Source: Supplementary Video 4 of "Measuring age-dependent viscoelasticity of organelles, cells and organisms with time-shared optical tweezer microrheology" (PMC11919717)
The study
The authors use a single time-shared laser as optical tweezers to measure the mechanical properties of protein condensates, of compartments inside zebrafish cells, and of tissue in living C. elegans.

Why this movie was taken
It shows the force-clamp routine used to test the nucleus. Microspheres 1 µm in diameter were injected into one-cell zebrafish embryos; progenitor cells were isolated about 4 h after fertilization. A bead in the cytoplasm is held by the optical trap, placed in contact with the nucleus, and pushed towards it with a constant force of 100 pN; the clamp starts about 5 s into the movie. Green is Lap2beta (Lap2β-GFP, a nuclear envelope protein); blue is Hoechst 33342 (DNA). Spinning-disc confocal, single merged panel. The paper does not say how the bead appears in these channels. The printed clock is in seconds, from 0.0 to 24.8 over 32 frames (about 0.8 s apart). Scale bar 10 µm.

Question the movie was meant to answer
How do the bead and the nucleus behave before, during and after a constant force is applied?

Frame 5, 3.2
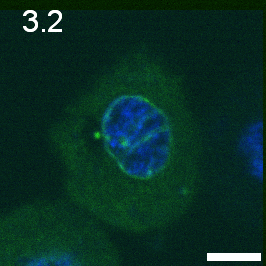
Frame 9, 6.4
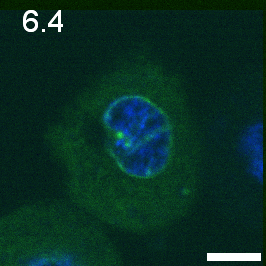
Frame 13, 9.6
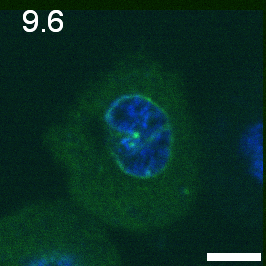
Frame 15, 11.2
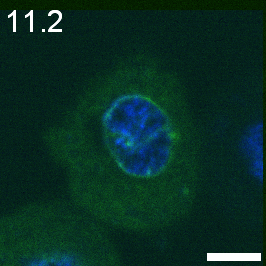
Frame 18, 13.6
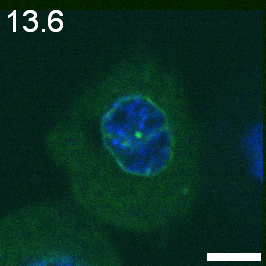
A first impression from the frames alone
The nucleus fails after a delay under the push: bead advance slows, then runs away about 3 to 4 s after the first dent. Seen: read approximately from the sheets, the bead advances about 4 µm, then 1.2, 0.5 and 0.4 µm per frame up to 8.8 s, then about 1, 3 and 4 µm per frame up to 11.2 s. At 10.4 s the bead is ahead of the Lap2β funnel, which ends bluntly behind it. Inference: decelerating and then accelerating travel at nominally constant force resembles creep rupture, in which bonds or membrane give way after a waiting time rather than at a threshold force. The slow creep ends before the visible escape, so a viscoelastic fit should probably stop near 8.8 s. Other explanations are slippage around a lamina or chromatin obstacle, or a loss of force control.

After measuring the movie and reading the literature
Pushed bead creeps, then bursts into the nucleus
A tiny bead pushed against a cell nucleus sinks in fast, then slowly, and after about 3 to 4 seconds suddenly shoots across the inside, which is what the authors describe and plot themselves.

What is missing comes first. The tests that would show a force-dependent waiting time, namely this cell's force trace and break times at several forces, cannot be run from the movies. The one test of an open hole that could be run came out negative: in Video 5 the ratio of NLS-GFP around the nucleus to that inside did not rise, 0.094-0.103 before the dent and 0.087-0.097 during it and after the crossing. There was no positive control, so a small or quickly sealed gap remains possible.

The motion itself is real. In this one cell the bead moves 4.24, 0.98, 0.58, 0.51, 0.91, 3.00 and 3.70 µm per 0.8 s, with fit errors of at most 0.06 µm, after a steady rest. Drift and repeated frames do not explain it. At 10.4 s the bead is ahead of the Lap2β funnel, and at 11.2 s it reaches the far envelope and then recoils.

A dent followed by a sudden crossing is seen in this movie and in 2 of 2 others that show an insertion. The slow-then-fast profile is seen in the one of those where the bead can be tracked, Video 3, apparently another cell: 2.2 px per half second, then 10 and 24 px. In Video 5 the nucleus is dented for about 2 s and the bead then bulges its far side, but the bead is hidden meanwhile.

The best explanation is that the envelope creeps, gives way locally, and lets the bead cross the softer interior. The crossing is seen; the opening and its cause are inferred. A trial in the paper holds 120 pN through the jump apart from a brief dip, which speaks against lost force control as a general cause, though not for this cell.

The source paper already reports this. Extended Data Fig. 7 says that the bead creeps and eventually breaks the envelope, marks 'NE break', and shows about 7 successful control traces breaking at roughly 5 to 41 s, from normalized depths of roughly 0.04-0.09 µm/pN. This cell's depth, 0.07, lies in that range; its delay, 3-4 s, is a little shorter than any of them. Other trials never broke through. Methods already end the creep fit at 5 s or before penetration. Supplementary Fig. 25b agrees that no leak is visible. The caption puts entry at 11 s, about a second later than the pixels do.

The nearest other work opened shows that curvature and strain rate favour nuclear rupture. Nothing in the observation is new; whether the delay is a random lifetime or a critical depth remains an open question. Low interest.

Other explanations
1) Slip past a chromatin or lamina obstacle, or a membrane-wrapped bead pinching in, without an open rupture: about 10%. For: no NLS-GFP leak in 1 of 1 cell measured. Against slip alone: bead ends inside while the near envelope re-rounds. A membrane coat cannot be tested, as the bead is already bright green. 2) Loss of force control or a trap step: under 5%; against, flat 120 pN with a brief dip in the authors' other trial, and repetition; not excluded here because this cell has no force trace. 3) Critical indentation rather than a waiting time: open. The 7 successful control traces jump from roughly 0.04-0.09 µm/pN at roughly 5-41 s (read by eye), so neither one time nor one normalized depth is common to all; force per trace is not shown. 4) Defocus: explains blur in frames 14-16, not the motion.

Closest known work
Nearest is the source paper, PMC11919717 (opened): same experiment, same result. Left as new: nothing in the observation; only an untested question, waiting time against force. PMC8928808 (opened): curvature and strain rate dilute lamins and favour nuclear rupture; by micropipette and migration, not a constant-force bead. PMC12560078 (opened): nanoneedle AFM on nuclei in living cells; 150-250 nm elasticity fits, and the passages I read show no delayed failure. PMC4490570 (opening of abstract only): optical-tweezer stiffness of isolated nuclei.

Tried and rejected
Drift, repeated frames and tracking noise as causes. NLS-GFP leak as proof of an opening: measured, came out negative. Membrane coat on the bead: not testable. Video 7 as a repeat: starts too late. Video 3 scale bar: none found, so its steps stay in pixels. Tests that cannot be run here: force trace of this cell, several forces on one cell type, lamin or chromatin perturbation of break time. Literature searches found no closer paper.

